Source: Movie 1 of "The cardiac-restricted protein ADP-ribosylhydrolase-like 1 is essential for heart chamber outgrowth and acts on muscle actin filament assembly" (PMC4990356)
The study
The authors reduce Adprhl1 in Xenopus laevis embryos with morpholinos that interfere with splicing of its RNA, over-express it in the heart with transgenes, and study heart chamber formation and muscle fibre assembly.

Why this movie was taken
It records live hearts of stage 41 tadpoles carrying the Tg[actc1:GFP] (cardiac actin) reporter, whose fluorescence makes the heart visible; it is not a calcium sensor. The picture is greyscale, brighter meaning more fluorescence. Three tadpoles are shown one after another, one per view, not side by side: first a non-injected, stage-matched sibling control, then two tadpoles injected with Adprhl1-e2i2MO into both dorsal blastomeres at the four-cell stage, which places the morpholino in cells of the forming heart. Ventral views, anterior to the left. Captured at 300 ms per frame; no clock or scale bar is given. Many file frames are repeats (about 150 distinct of 1345), and the frames where the tadpole changes are not stated.

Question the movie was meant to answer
How does the heart move in each tadpole, with and without the morpholino, and do the two injected tadpoles look alike?

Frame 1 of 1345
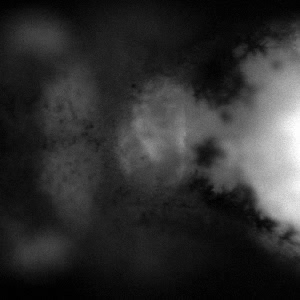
The heart of a stage 41 tadpole is a looped muscular tube that has become a pump: blood returns through the sinus venosus to the atria, passes into the single ventricle, and leaves anteriorly through the outflow tract. Each beat depends on an electrical wave that releases calcium in the cardiomyocytes, so that myosin pulls on actin in their myofibrils and the wall shortens. Adprhl1 is a heart muscle protein, and the experiment asks whether chambers can form and contract when the morpholino disturbs splicing of its RNA.

By the stated order, this is the uninjected control. Its heart lies in the ventral midline as a rounded, moderately fluorescent organ, and the actc1 reporter marks its muscle without reporting calcium or force. Brighter ridges within it are probably folded or thicker walls, or inner muscle, seen through overlying tissue; chamber borders are not clear enough to name. The much brighter mass behind is probably yolky gut and liver, largely autofluorescent, and dark branched pigment cells mask parts of the region. The dim paired patches anteriorly are probably head muscle.

One frame cannot show whether the heart is filling or contracting. At 300 ms per frame, a fast beat will also be sampled only coarsely.

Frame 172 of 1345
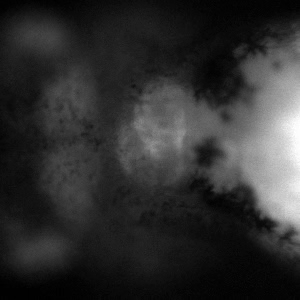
The control heart is beating: its wall changes shape on almost every new image while the pigment cells beside it and the gut behind barely move, so the movement comes from the heart's own muscle rather than a body shift. The bright muscle ridges stand apart around a darker centre, then draw together, mainly because the anterior ridge moves back toward the posterior one; at the strongest closures their separation falls by roughly a quarter. The centre is wide at frame 163 and crowded by ridges in the current frame. That dark region is probably the ventricle's blood-filled cavity, wide when filling and narrowed as cardiomyocytes shorten and thicken the wall, although overlap with another chamber could contribute.

The anterior end on the animal's right tightens while the centre is open, so parts of the heart contract in turn. Open and closed views alternate almost image by image, which at 300 ms per image means about one beat every 0.6 s, or 1.6 to 1.7 beats per second. The swing looks weaker early and stronger later because this sampling slides slowly through the beat, not because the heart gains force. Ridges brighten as GFP-filled muscle bunches up, not through new actc1 expression.

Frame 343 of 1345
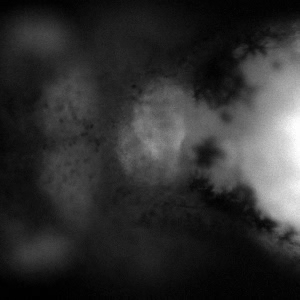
The control heart keeps pumping, and its two parts work reciprocally throughout the interval. Whenever the central cavity is open, the muscle of the anterior flank on the animal's right is compact and bright with its outer border drawn in; when the ridges close the cavity, that flank becomes broader and dimmer. One compartment is therefore probably filling while its neighbour contracts. The centre is probably the ventricle, and its partner is best read as the outflow tract, which lies at the same anterior-right position in the companion calcium recording of a control heart and widens there to a hollow ring. An overlapping atrium cannot be fully excluded, since the atria lie behind the ventricle in this view.

The alternation looks strong at first, faint near frame 262 and strong again by frame 325. The rhythm itself does not falter: the images simply catch mid-beat phases for a while. Relaxation matters as much as shortening, because calcium must be cleared from the cardiomyocytes before the cavity can refill. The rate stays at 1.6 to 1.7 beats per second, but blood flow cannot be seen here.

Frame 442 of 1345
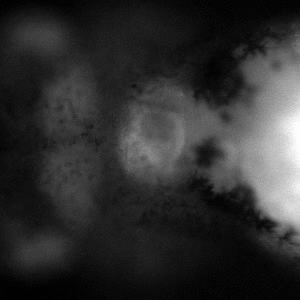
The control heart goes on opening and closing its central cavity to the end of its recording, with no pause. On nearly every successive image the muscle ridges switch between crowding the centre, as at frame 433, and lining a broad dark space, as at frame 442. The alternation is at its clearest here because the images again catch the beat close to its two extremes.

The anterior flank on the animal's right does the opposite each time: it is dense and bright when the cavity is open, broad and dim when the cavity is closed. The coupling is tight, as expected if the ventricle ejects into an outflow tract that is stretched at that moment and then tightens while the ventricle refills. The surrounding pigment cells are unchanged, so this is still the uninjected sibling. Its ventricle, if that is the cavity, relaxes fully enough to reopen widely after every beat, at the same 1.6 to 1.7 beats per second as before.

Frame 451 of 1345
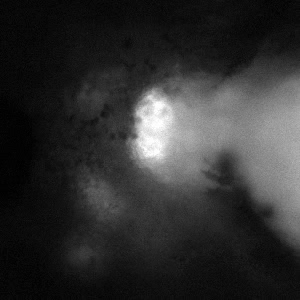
The pigment pattern, head and gut outline have all been replaced at once, so this is a different animal: by the stated order, the first tadpole given Adprhl1-e2i2MO. Its precursors still became heart muscle, because the actc1 reporter shines strongly in the ventral midline. Differentiation therefore did not fail outright, though GFP cannot show whether the actin is built into working myofibrils.

The organ differs from the control's: the bright muscle is a compact mass, short from head to tail and elongated across the midline, with small darker patches but no broad central cavity. The ventricle may have failed to expand, or this heart may be caught contracted or tilted. It outshines the gut here, unlike the control's, so a simple display change is not enough; densely packed muscle, a shallower position or stronger transgene expression could explain it.

One view of this animal cannot show whether the wall beats.

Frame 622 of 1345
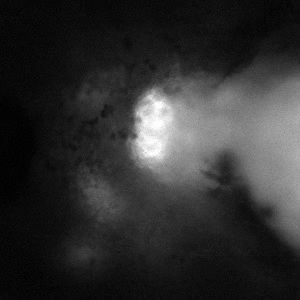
The ventricle of this first injected tadpole does not pump. Its bright lobes and small dark patches keep the same arrangement, and its length across the midline stays constant to within about one per cent, whereas the control's ridges closed by about a quarter. The compact shape therefore looks lasting rather than a briefly contracted phase.

The animal is not motionless, however. A small area just behind the muscle mass, on the animal's right, brightens and dims by several per cent in a steady rhythm, either about 1.2 or about 2.1 times per second, which this sampling cannot tell apart. The anterior border of the mass moves very slightly at the same rhythm. The atria and sinus venosus lie behind the ventricle, so a weak inflow or atrial beat that tugs on an inert ventricle is the likeliest reading; a faint ventricular twitch is possible.

The muscle has differentiated enough to express the actc1 reporter, yet its wall neither shortens nor refills noticeably. Reduced Adprhl1 has probably left myofibrils too sparse or disordered to pull the wall together. Tadpoles this small can survive without circulation for a while by diffusion, so a still ventricle need not mean a dead animal.

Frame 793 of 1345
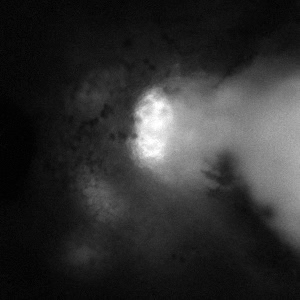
The first injected tadpole's ventricle still does not pump. The outline, length and lobes of its muscle mass stay the same, and no cavity opens. The weak rhythm in the small area behind it, on the animal's right, continues unchanged, as does the barely detectable movement of its anterior border. Something in this heart, probably the inflow or atrial muscle, therefore keeps beating while the ventricle does not respond with a useful contraction.

The sampling would reveal a ventricular beat like the control's, because it resolves even this small movement nearby. Reporter signal remains strong, so the muscle has not obviously been lost. What is missing is coordinated, forceful shortening. Incomplete myofibril assembly after Adprhl1 disruption is my favoured explanation. Failed excitation is less likely, because in the companion recording of another mechanically inert heart given this morpholino, repeated calcium waves still cross the ventricle, although calcium was not recorded in this animal.

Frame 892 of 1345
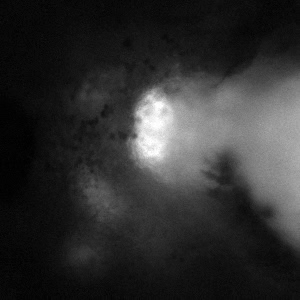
The first injected tadpole's ventricle remains inert to the end of its recording: the actc1-labelled muscle keeps its outline, its lobes and small dark patches hold their arrangement, and no cavity opens or closes. Over about 15 s it never produces a single clear contraction, so occasional beats between long rests look unlikely.

The small area just behind the heart, on the animal's right, still brightens and dims rhythmically, with no sign of fading. Neither the focus nor the body position changes noticeably, so this is tissue movement and fits a weak inflow or atrial beat.

A heart that keeps a regular rhythm at its inflow side but has a strongly labelled, mechanically quiet ventricle fits poor myofibril assembly in the ventricle better than loss of pacemaking, though the reporter shows neither filaments nor excitation. The pigment pattern shows that this is still the same animal, so the second injected tadpole has yet to be compared.

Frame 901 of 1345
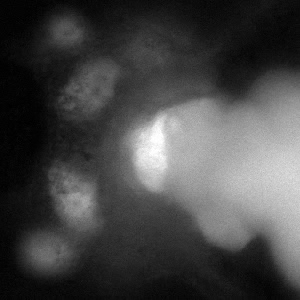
The whole anatomy has changed at once, including the head muscles, pigment and gut outline, so this is a third animal: by the stated order, the second tadpole given Adprhl1-e2i2MO. Its heart precursors also became actc1-expressing muscle, so differentiation went ahead in both injected animals.

The heart muscle forms a narrow, tapering wedge pressed against the front of the yolky gut and liver. Like the first injected heart, it lies compactly across the midline with no broad central cavity, but it is slimmer and smoother, without that heart's lobes and dark patches. The ventricle has probably failed to expand here too, though a contracted phase, body tilt or overlap with the gut could also narrow it. A dimmer anterior fringe might be outflow tract or out-of-focus wall.

The paired head muscles are clearer than in the first injected tadpole, perhaps because fewer pigment cells cover them. One view cannot show whether this heart beats.

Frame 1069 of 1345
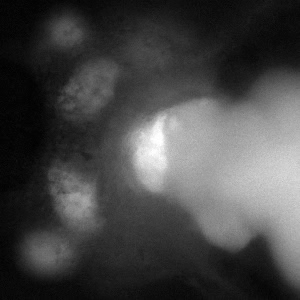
The second injected tadpole's heart moves, but it does not pump effectively. Both ends of the wedge of actc1-labelled muscle draw in and spread out roughly together, shortening it across the midline by 3 to 4 per cent in a steady rhythm of either about 1.2 or about 2.1 cycles per second. The faint anterior fringe varies in step, dimming when the ends spread. No cavity opens within or beside the wedge, and its anterior and posterior borders hardly shift.

The head muscles do not share this rhythm, so it comes from the heart region rather than from drift or focus. It is much weaker than the control's beat, in which the ridges closed by about a quarter. A weak twitch of the ventricle could cause it, but so could atria beating behind an inert ventricle and pulling or bulging its ends, and the view cannot separate these.

Both injected hearts thus share the main defect, labelled muscle without an opening and closing chamber, and both keep a faint rhythm, but that rhythm is larger in this animal and reaches both ends of the heart. Variation in morpholino dose, looping or body tilt could explain the difference. Disordered myofibrils after Adprhl1 disruption would fit both.

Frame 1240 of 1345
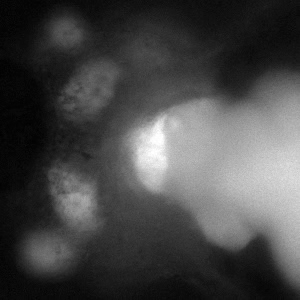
The second injected tadpole's heart keeps up its small, regular movement without becoming a pump: the two ends of the actc1-labelled wedge still draw in and spread together, changing its length by between 3 and 4 per cent each cycle, and no cavity opens. The small patch just behind the tapered end, on the animal's left, varies faintly at the same rhythm, which is compatible with an inflow or atrial region beating under it, although the moving end of the wedge could produce the same change.

The amplitude neither grows nor fades, and there are no long rests, so a pacemaker is still driving some part of this heart. That makes a general failure of excitation unlikely. The ventricle's muscle switched on actc1 but contracts weakly at most, for which poorly assembled myofibrils remain the probable cause; the filaments themselves are not visible here.

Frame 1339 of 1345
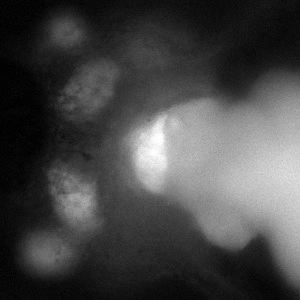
The second injected tadpole's heart continues its faint rhythm to the end: both ends of the actc1-labelled wedge draw in and spread by a few per cent of its length, the small patch behind the tapered tip varies in time with them, and still no cavity opens.

Across the movie, the control ventricle, if that is the central cavity, opens and closes strongly at 1.6 to 1.7 beats per second, while both injected hearts are compact and have no visible pumping chamber. They are not completely still: the first moves only in a small area behind the muscle and barely at its anterior border, the second at both ends. Adprhl1-e2i2MO therefore goes with loss of effective pumping and apparently of chamber expansion, but not of actc1 expression or of all cardiac rhythm. Poor myofibril assembly is still my preferred cause: the same group reports short, disarrayed myofibrils after this knockdown, while the calcium signal still crosses the inert ventricle [PMC7390403].

Two animals cannot show how consistent the defect is, and with only an uninjected comparison, the movie alone cannot exclude off-target or injection effects.

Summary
The tadpole heart pumps when cardiomyocyte myofibrils shorten and relax in a coordinated way around blood-filled chambers. The actc1 reporter shows the muscle, but not calcium or force. The file holds 150 distinct images, 50 per animal; at 300 ms each, that is about 15 s per tadpole.

In the control (frames 1–442), the muscle ridges close around a central space, probably the ventricular cavity, and open again on nearly every other image, or 1.6 to 1.7 beats per second. The anterior flank on the animal's right changes in the opposite sense throughout, as expected of an outflow tract that fills as the ventricle ejects.

In the first injected tadpole (frames 451–892), the labelled muscle forms a compact, lobed mass that neither shortens nor fills noticeably; only a small area behind it, on the animal's right, moves rhythmically, with a trace of movement at the anterior border. In the second (frames 901–1339), the muscle forms a smoother wedge whose two ends draw in and spread by 3 to 4 per cent of its length, also rhythmically. Both hearts therefore made actc1-expressing muscle and keep a rhythm, but neither has a working ventricular pump. Poor myofibril assembly is probable, but filaments are not visible here.

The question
The movie answers clearly for pumping in these three animals. The control heart moves strongly: ridges crowd the centre at frame 433 and surround a wide cavity at frame 442, and the same alternation runs through the whole recording, appearing weaker near frames 37 and 262 only because the sampling catches mid-beat phases. Neither injected heart opens or closes a cavity.

The two injected tadpoles are alike in being compact, brightly labelled and unable to pump. They differ in shape, lobed at 793 and wedge-like at 901 and 1339, and in residual movement, which is nearly confined to the tissue behind the first heart but reaches both ends of the second. Their rhythm is about 1.2 or 2.1 per second; images 300 ms apart cannot say which. Weak ventricular twitching and atria beating behind an inert ventricle would both fit.

It answers only partly for the morpholino's effect. Two animals cannot show consistency, and without a control morpholino or rescue the movie alone cannot assign the defect to Adprhl1. The cause is not shown here, but in the companion recording of another inert heart calcium waves still cross the ventricle, and later work by the group reports disarrayed myofibrils with the calcium signal intact [PMC7390403]. That places the fault more probably in the contractile machinery than in excitation.

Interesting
1. Both injected hearts outshine their own gut, by about 1.5 times in the first and 1.2 times in the second, whereas the control heart is about half as bright as its gut (442 versus 793 and 901). Collapsed, densely packed muscle could explain this, as could transgene copy number or depth; raised actc1 transcription is less likely, since expression of myofibril subunit genes is reported unaltered after the knockdown [PMC7390403]. The pattern is clear; its cause is uncertain. Confocal volume measurements and transgene quantification would separate these.

2. Neither injected heart shows a broad cavity, and lack of beating alone may not explain it. Xenopus tropicalis hearts without the myosin Myh6 never contract, yet they loop and form chambers that are dilated, not small [PMC2786259]. The compact shape therefore suggests that Adprhl1 loss acts on chamber growth beyond simply stopping the beat. Moderate confidence, across species. Sections of morphant and Myh6-deficient hearts at matched stages would test it.

3. The injected hearts keep a regular rhythm although their ventricles do not pump. Atrial or inflow muscle may be less affected than ventricular muscle, with the larger movement in the second animal reflecting a milder defect or a different tilt. Low to moderate confidence, since the chambers are not resolved. Faster imaging in side view, with atria and ventricle separately marked, would show which muscle contracts.

